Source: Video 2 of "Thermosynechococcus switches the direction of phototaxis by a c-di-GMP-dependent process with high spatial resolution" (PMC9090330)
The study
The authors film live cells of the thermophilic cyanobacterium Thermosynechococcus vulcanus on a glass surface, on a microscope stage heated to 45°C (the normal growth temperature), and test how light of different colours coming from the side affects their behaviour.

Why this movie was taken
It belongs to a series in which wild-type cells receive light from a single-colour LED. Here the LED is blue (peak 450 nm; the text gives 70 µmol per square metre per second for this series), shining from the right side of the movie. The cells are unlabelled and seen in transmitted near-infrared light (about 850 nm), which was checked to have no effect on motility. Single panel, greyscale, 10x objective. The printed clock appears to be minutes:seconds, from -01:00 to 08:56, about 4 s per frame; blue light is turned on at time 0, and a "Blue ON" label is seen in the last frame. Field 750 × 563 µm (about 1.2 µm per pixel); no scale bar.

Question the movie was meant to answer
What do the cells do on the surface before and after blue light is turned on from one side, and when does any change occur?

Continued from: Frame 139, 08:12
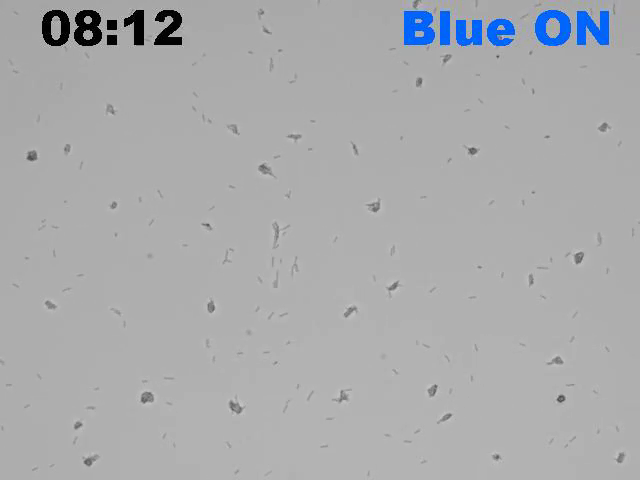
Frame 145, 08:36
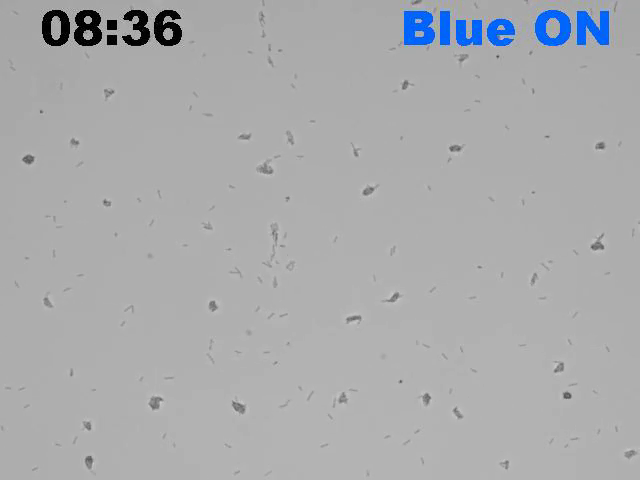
The cells keep twitching without steering after eight and a half minutes of blue light. Near the lamp, one knot crawls about 27 µm, mostly lampward, and another gains some 19 µm, but two neighbours retreat about 16-19 µm and a third goes 22 µm almost straight crosswise. Far-side groups mostly shift 7-13 µm, some lampward, or stay put, while one moves about 19 µm crosswise.

The fastest lampward knot captures a slender neighbour, probably one or two rods. They start about 30 µm apart, both shift toward each other, and touch by 08:28, after which the neighbour stays attached as an arm. Pili on either partner could have pulled.

Single rods give better evidence for the tipping I inferred: near the lamp, several shrink to a dark dot and lie flat again within about 4-8 s, and one repeats this. Attachment by one pole, probably through its pili, would let a rod pivot upright and fall in a new direction, which helps explain why its alignment is not kept.

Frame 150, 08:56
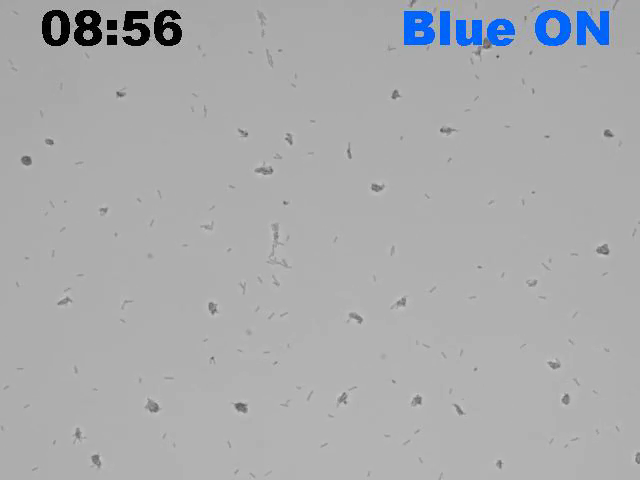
After nearly nine minutes of blue light, the cells still twitch without steering. On the far side, one small knot retreats about 29 µm, nearly half of that within one 4 s step, while another holds for 8 s and then crawls some 20 µm lampward. Near the lamp, several groups shift 10-20 µm toward the light, away from it or crosswise, and others barely move.

A knot by the lamp edge draws in its protruding arm, probably the recently captured neighbour, within about 4 s and stays compact, perhaps through pilus retraction between cells. Meanwhile a far-side knot splays into a star. One lamp-side rod tips to a dot at 08:48 and is flat again at a new angle 4 s later, further support for pivoting on one pole.

Blue light alone, at this intensity, thus leaves pilus motility running but gives it no lasting direction. Steering may require another colour as well. Of the roughly 130 lone rods and pairs left, about 80 do not move, so most motile cells are now in knots, which hold about three fifths of the cell material. Without a long dark control, this gathering cannot be credited to blue.

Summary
*Thermosynechococcus vulcanus* probably crawls by twitching: polar type IV pili extend, grip and retract, and steering would require light to bias which pili act. Cells already moved during the dark minute (-01:00 to 0), mostly as scattered, unaligned rods, so blue light was not needed to start motility. After blue came on, they kept moving to 08:56 without a lasting shared heading. Lamp-side groups leaned away from the light around 03:04-03:40 and 07:28, and toward it around 06:08, but each lean faded. Among groups followed for half a minute or more, 39 ended nearer the lamp and 38 farther from it.

The larger change was in association, and it began as blue came on. Lone rods and close pairs, steady near 370 in the dark, fell to about 325 by 00:16, 280 by 01:32, 220 by 03:40 and 130 by 08:56. The share of cell material in groups of about four or more rods rose from under a tenth to about three fifths, levelling off after about 07:12. Groups travelled as units, often at 1-3 µm/s, while merging, splitting, splaying and tightening. About 80 lone rods were immobile at any time, so motile lone rods fell from about 290 to 50: most cells that could crawl ended up in knots.

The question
Before blue light, the cells crawl with no common direction. Afterwards they continue, with no abrupt change in motility, alignment or heading. Opposite headings at 03:04, 04:04 and 07:48, and a net group drift of about 1 µm/min, within error of zero, argue against phototaxis. The same measurement on this study's companion movies shows clear drift toward green light and about 25 µm/min away from combined green and blue. What does change at time 0 is association: lone rods start joining within 4-8 s, and gathering continues for about seven minutes.

The movie answers fairly clearly that blue alone, at this intensity, does not visibly steer the cells within nine minutes. It answers only partly what blue does instead. The timing suggests that light promotes gathering, but companion cells gather even faster when green, or green plus blue, comes on, so this is not special to blue, and only one minute of darkness serves as control.

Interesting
1. Knotting that starts with the light. Lone rods hold steady in the dark minute, then decline as soon as blue comes on. Light could make pili stickier or more active between cells. SesA and cyclic di-GMP drive blue-light aggregation in this species, but over 48 h at 31°C (PMC5871770). In a companion movie, cells lacking the pilus motor PilB neither crawl nor gather under green light, so pili are probably needed. I am confident of the trend and its timing, not the cause. Test: matched nine-minute dark movies, repeated light-on steps, and *sesA* and pilus mutants under blue.

2. Mobile and anchored cells. Some knots crawl and reverse, while others stay nearly fixed for minutes, such as one far-side knot from 03:40 to 08:56. About 80 lone rods are also fixed throughout, though many of the individual rods change. Headings may reflect a shifting tug-of-war, and non-motile rods or matrix may anchor groups. The behaviour is clear, the mechanism a guess. Test: label pili and matrix at high magnification, and mix motile with pilus-deficient cells.

3. Rods tipping upright. Some rods seem to shrink to a dot and lie flat again within 4-8 s, sometimes at a new angle. A higher-magnification companion movie shows one rod alternating between flat and upright in this way, and upright walking on one pole is known in this species and has less directional persistence (PMC12288463). Pivoting could therefore randomise heading. I am fairly sure of the tipping, less of its effect. Test: fast three-dimensional imaging with pole and pilus labels.

